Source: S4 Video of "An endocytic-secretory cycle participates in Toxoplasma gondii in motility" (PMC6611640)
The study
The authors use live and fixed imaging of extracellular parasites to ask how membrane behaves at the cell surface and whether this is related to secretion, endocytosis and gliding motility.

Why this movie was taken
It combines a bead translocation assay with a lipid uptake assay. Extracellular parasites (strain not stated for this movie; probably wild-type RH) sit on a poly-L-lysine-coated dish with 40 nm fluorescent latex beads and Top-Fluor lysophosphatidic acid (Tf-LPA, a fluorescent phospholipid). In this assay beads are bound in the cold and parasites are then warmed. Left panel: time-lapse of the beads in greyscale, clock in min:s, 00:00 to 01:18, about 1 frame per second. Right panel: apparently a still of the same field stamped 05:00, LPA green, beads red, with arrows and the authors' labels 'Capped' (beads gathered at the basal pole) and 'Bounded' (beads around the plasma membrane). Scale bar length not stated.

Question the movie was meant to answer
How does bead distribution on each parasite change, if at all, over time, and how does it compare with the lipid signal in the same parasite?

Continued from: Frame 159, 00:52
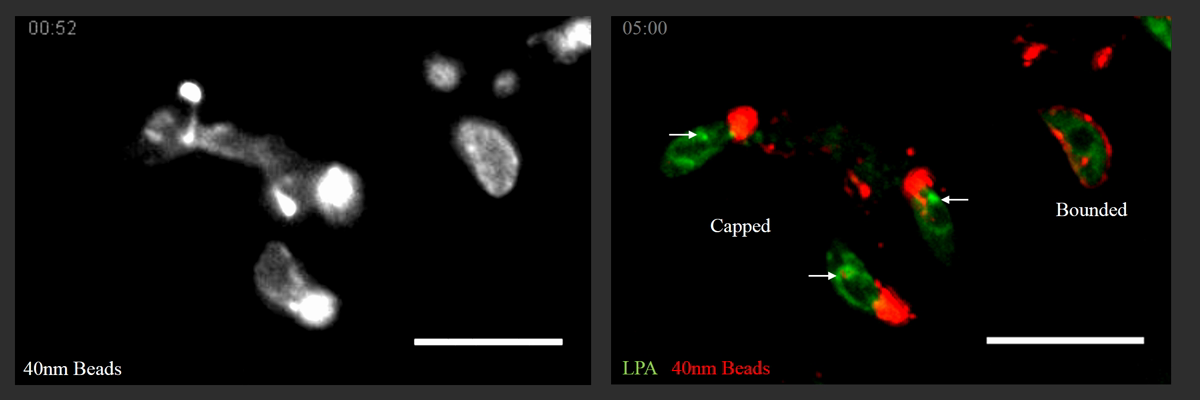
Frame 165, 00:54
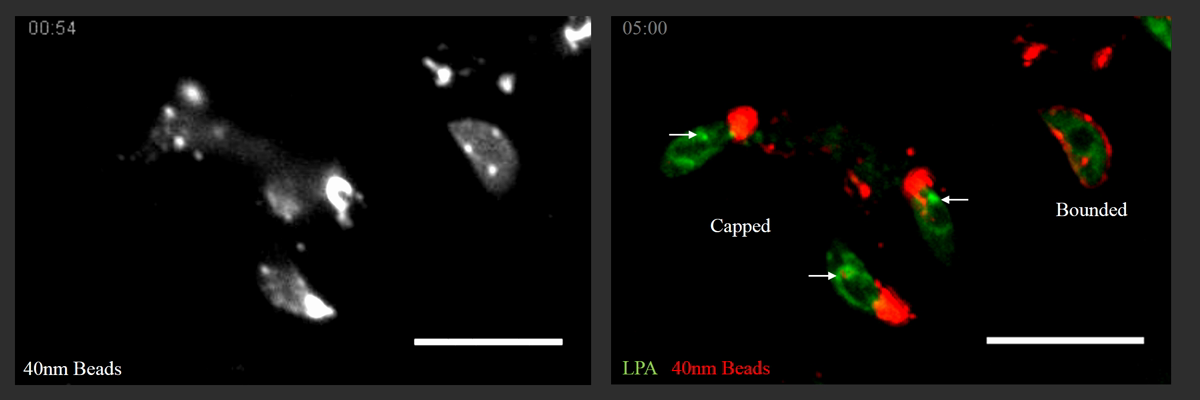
The upper parasite's travelling bead patch has resumed its rearward movement after its stall, and by 00:54 it is a discrete focus on the side of the body, closer to the capped pole. This occurs as the view shifts, probably to the undersides of the parasites, so its brightness cannot be compared, but its position continues the same path. A separate focus on the strand-side flank reappears near where it was seen at this depth at 00:43. The front now carries only scattered spots.

By 00:54, spots also appear in the bare spaces beside several parasites, most likely beads stuck to the coated dish. At the same depth, the isolated parasite's separate foci return and the lowest parasite's upper focus reappears. Beads trapped between parasite and dish would explain why these foci have stayed so still, although that is a guess.

The other caps persist. The neighbour's reopens as a horseshoe with a tail along one flank, supporting a surface shell, while the lowest parasite's narrows to a sharp wedge at its pole. Its body stays beaded, so clearance remains partial. The strand and the intense cluster between the cells fade together, placing them farther from this plane.

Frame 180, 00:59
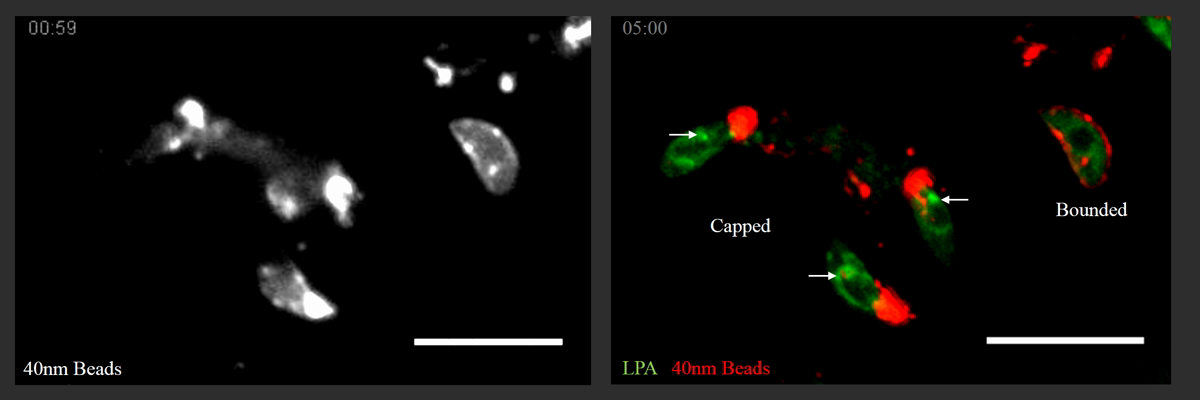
The upper parasite completes the delivery of its front beads to the cap. From 00:54 to 00:57 the travelling focus moves about another quarter of a body length along its side, and by 00:58 it has merged with the bead mass already at the basal pole. This patch was on the front tip at 00:42, so the whole journey took about fifteen seconds, with one stall. Fading in and out of focus cannot explain a path like this while a spot beside the parasite, probably on the dish, stays put.

The pole's cap also moves inward, toward the body, while the flank focus stays nearly still or drifts the other way. The parasite is therefore not simply sliding, though rolling or retraction of its rear could contribute. Local rearward flow of membrane or of motor-linked adhesins would fit; the beads cannot separate them.

The lowest parasite's cap begins to enlarge again from about 00:56, so more beads are probably arriving there as well. The neighbour's cap stays constant in size once the depth settles, and the isolated parasite's foci remain fixed, so transport still differs between parasites.

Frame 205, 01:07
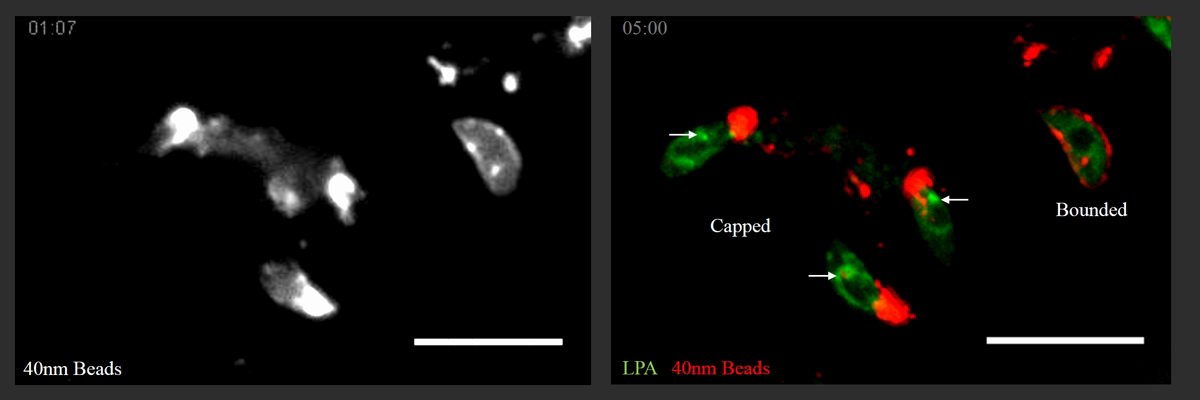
The lowest parasite undergoes a second burst of capping. Over these eight seconds its cap spreads forward and enlarges by about 30 per cent, taking in most of a focus on its flank, while label at the front fades by about a fifth. The isolated parasite keeps its brightness and the neighbour's cap keeps its size, so a depth change does not explain it. Beads are therefore still being carried rearward more than half a minute after the cap first looked stable.

The upper parasite consolidates its beads into one larger cap, and most of the visible movement is by the cap itself. The cap creeps inward from about 01:00, while the flank focus stays nearly still through 01:04. By 01:06 an arm joins them into a comma, and by 01:07 this has thickened into a rounder mass farther toward the front. A spot beside the parasite barely moves, and the other parasites shift slightly the opposite way, so drift is not the cause.

If the flank focus is held against the dish while the rear is pulled forward, that material would move rearward relative to the cell, as in gliding. The bead-poor front does not show a clear advance, however, so rear retraction or rolling remains possible.

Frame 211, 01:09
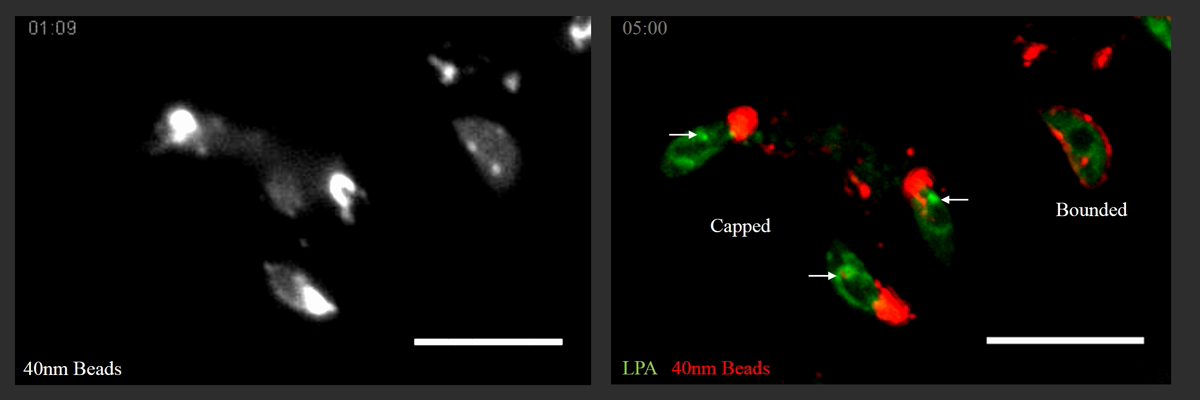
The upper parasite holds its newly consolidated cap, with no clear further transport in these two seconds. The bead mass stays compact and intense at the same pole, while the strand, debris and isolated parasite all dim by 01:09, probably because the focal depth changes. Surviving that shift makes the merger described earlier more credible as a lasting rearrangement of surface cargo.

The neighbour's filled cap reopens into a horseshoe with a tail along one flank, again fitting a shell of beads around the basal surface. Its opening lies roughly beside the bright lipid focus in the 05:00 still, so lipid may accumulate inside or just ahead of that shell while beads remain outside; images minutes apart cannot confirm this.

The lowest parasite keeps its enlarged cap. At 01:08, before the field dims, its front still carries some beads but no more than at 01:07, so the recent loss there has not reversed. The isolated parasite's remaining foci stay fixed.

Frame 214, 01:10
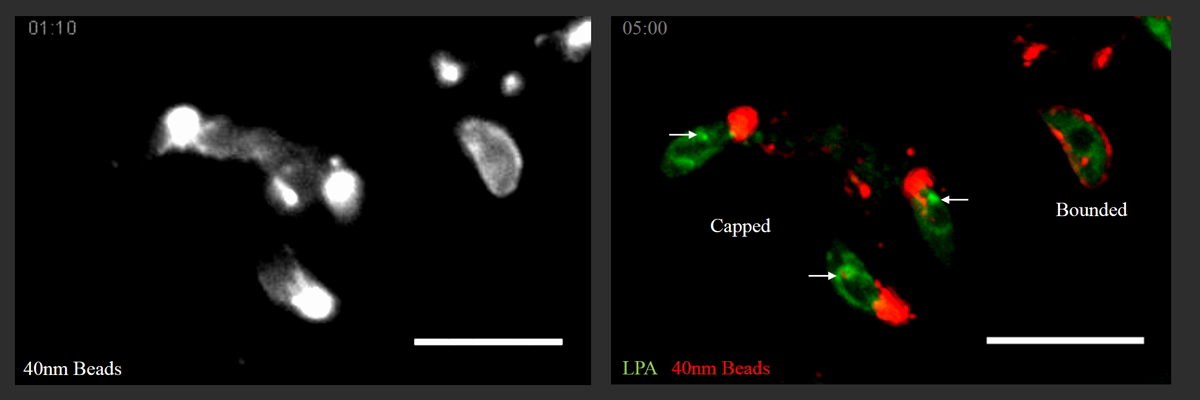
The parasites show no net rearward transport in this second; the view has probably moved from their undersides toward mid-body. The isolated parasite exchanges its fixed foci for a continuous rim, while the strand and the intense cluster between the cells return together.

At this depth the capped and bounded states contrast clearly. The isolated parasite's coat outlines its whole body, whereas the upper and lowest parasites have only dim label ahead of their caps and the neighbour's front half shows none. Because they share the field, this supports real polarisation, although tilt could hide some rims. All three caps persist at both depths, so the beads pile up around the pole in three dimensions. The neighbour's horseshoe filling is therefore not new delivery.

The strand now looks edged and meets the upper parasite's cap. With the faint lipid along it in the 05:00 still, that favours membranous material, perhaps a shed trail or overlying parasite, over beads alone.

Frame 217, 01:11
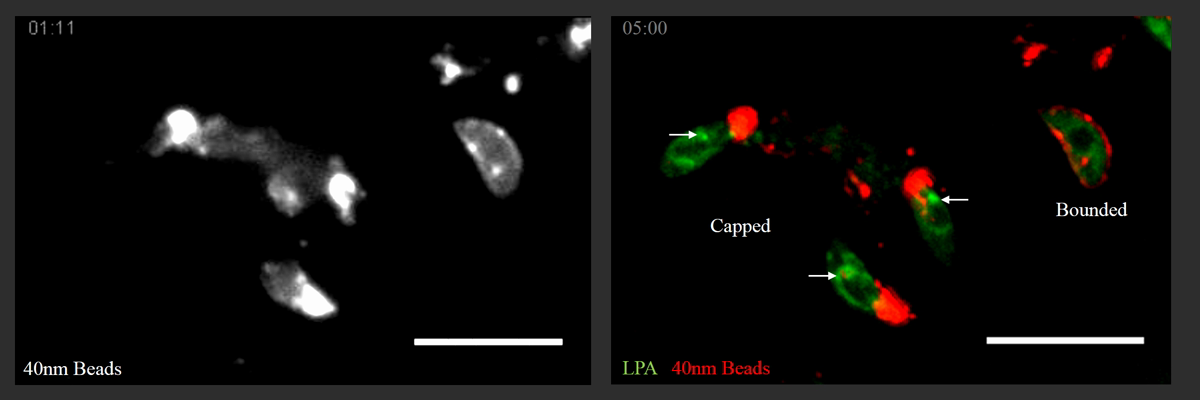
The parasites show no net rearward transport in this second; the view has probably returned to their undersides. The isolated parasite swaps its rim for the same separate foci, a spot reappears on what is probably the dish between the neighbour and the lowest parasite, and the strand and the intense cluster dim together.

At this depth the upper parasite's cap is lobed, a round mass with a smaller lobe on its lower side. The two bead groups that joined earlier may therefore be packed side by side rather than fully blended, so the rounding I described at 01:07 was probably partly blur. They have not separated again, which supports a lasting merger.

The neighbour's notched cap and flank tail return, again fitting a surface shell with some beads not yet cleared. The lowest parasite's cap narrows to its wedge, with a small focus just ahead of it and faint label reaching the front, so its clearance is still partial.

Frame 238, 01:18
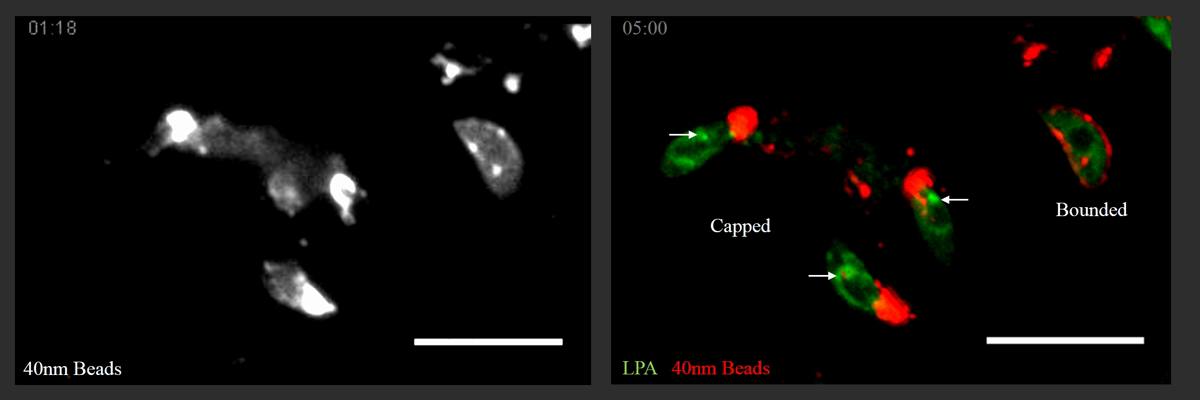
The capped parasites hold their beads at the basal pole without visible further transport. After a small depth change at 01:12 the view stays nearly steady to 01:18, making this one of the clearest tests for movement. The upper parasite's lobed cap stays put, so its earlier burst has paused or slowed greatly. The neighbour keeps its open horseshoe and flank tail, and the lowest parasite keeps its cap at constant size with some beads along its body. The isolated parasite's three foci do not move.

The 05:00 still adds the lipid comparison. The isolated parasite remains peripherally beaded, with two foci still at the same spacing, so it is not merely seconds behind. Tf-LPA lies mostly in the bodies ahead of the caps, with arrowed spots about twice as bright as anything in the bounded parasite, which is labelled more evenly. Lipid labelling therefore does not require a cap. Separation is not complete: a little bead signal lies beside the lipid spot of the lowest parasite and ahead of the neighbour's cap. Rearward membrane flow coupled to uptake could link capping to those spots. Other work found bead capping without a working actomyosin system (PMC5242020), but one lipid time point and four parasites here cannot settle the mechanism.

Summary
Tachyzoites carry bound surface cargo toward their basal end. Motor-driven adhesins could do this, or rearward membrane flow fed by secretion and balanced by uptake; bead capping has been reported without a working actomyosin system (PMC5242020). At 00:00, beads coat most of each parasite. The lowest parasite has a basal cluster by 00:12, and by 00:20 its cap is about 40 per cent larger and its front has lost nearly half its label. The connected neighbour sweeps its front beads rearward from about 00:16 to 00:20. The upper parasite's narrow basal end brightens by 00:05 and carries a dense cap by 00:25, but its front stays beaded. A patch leaves that front tip at 00:42 and merges with the cap by 00:58, and the cap then moves inward until about 01:07. The lowest parasite's cap grows again from about 00:56 to 01:07. All three caps persist to 01:18, while the isolated parasite stays coated.

Depth changes hide much of this from second to second, so growth is judged only between similarly focused views, with the isolated parasite as reference.

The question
The movie answers this largely for the beads. Three of four parasites change from broadly coated to capped, although the lowest keeps some body label. Two show beads being followed toward the cap: the neighbour's flank foci approach a fixed pole, and the upper parasite's patch travels from front tip to cap in about fifteen seconds, though rolling could contribute to the latter. The isolated parasite stays coated at 01:18 and 05:00.

At 05:00, Tf-LPA lies mainly inside bodies ahead of the caps, with arrowed bright spots in all three. The bounded parasite has dimmer, more even lipid. Beads and lipid thus mostly separate in capped cells, but a little bead signal lies beside lipid in two of them. One lipid time point cannot show when it entered, whether capping drives uptake, or which mechanism moves the beads.

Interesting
1. Capping comes in bursts with pauses. Bursts in the three parasites overlap between about 00:12 and 00:25, yet two have further bursts after 00:42 and one parasite never caps. Transport may be switched on and off in each parasite, perhaps through calcium signalling or secretion; a buffer that dampens secretion of adhesins also blocked bead binding and capping in other work (PMC5242020). Timing is fairly secure, the cause a guess. Test: image beads with a calcium reporter, then add an ionophore or chelator.

2. The isolated parasite's foci stay fixed throughout, at the depth where probable dish-bound spots appear, and two keep the same spacing at 05:00. Beads may be trapped at contact sites that resist transport. Immobility is well supported, trapping uncertain. Test: fast three-dimensional imaging with TIRF, on weaker coatings.

3. The upper parasite's cap sits on a fine neck and is drawn toward the body between about 00:53 and 01:07. In another movie of this study, a cap trails on a narrow neck behind a gliding parasite and is then left behind. By 05:00 the upper parasite's lipid-labelled front lies beyond its original beaded tip, so it may have begun to move forward, pulling its rear along. Cap movement is clear, forward gliding is tentative. Test: label plasma membrane and inner membrane complex, and repeat with actin inhibited.

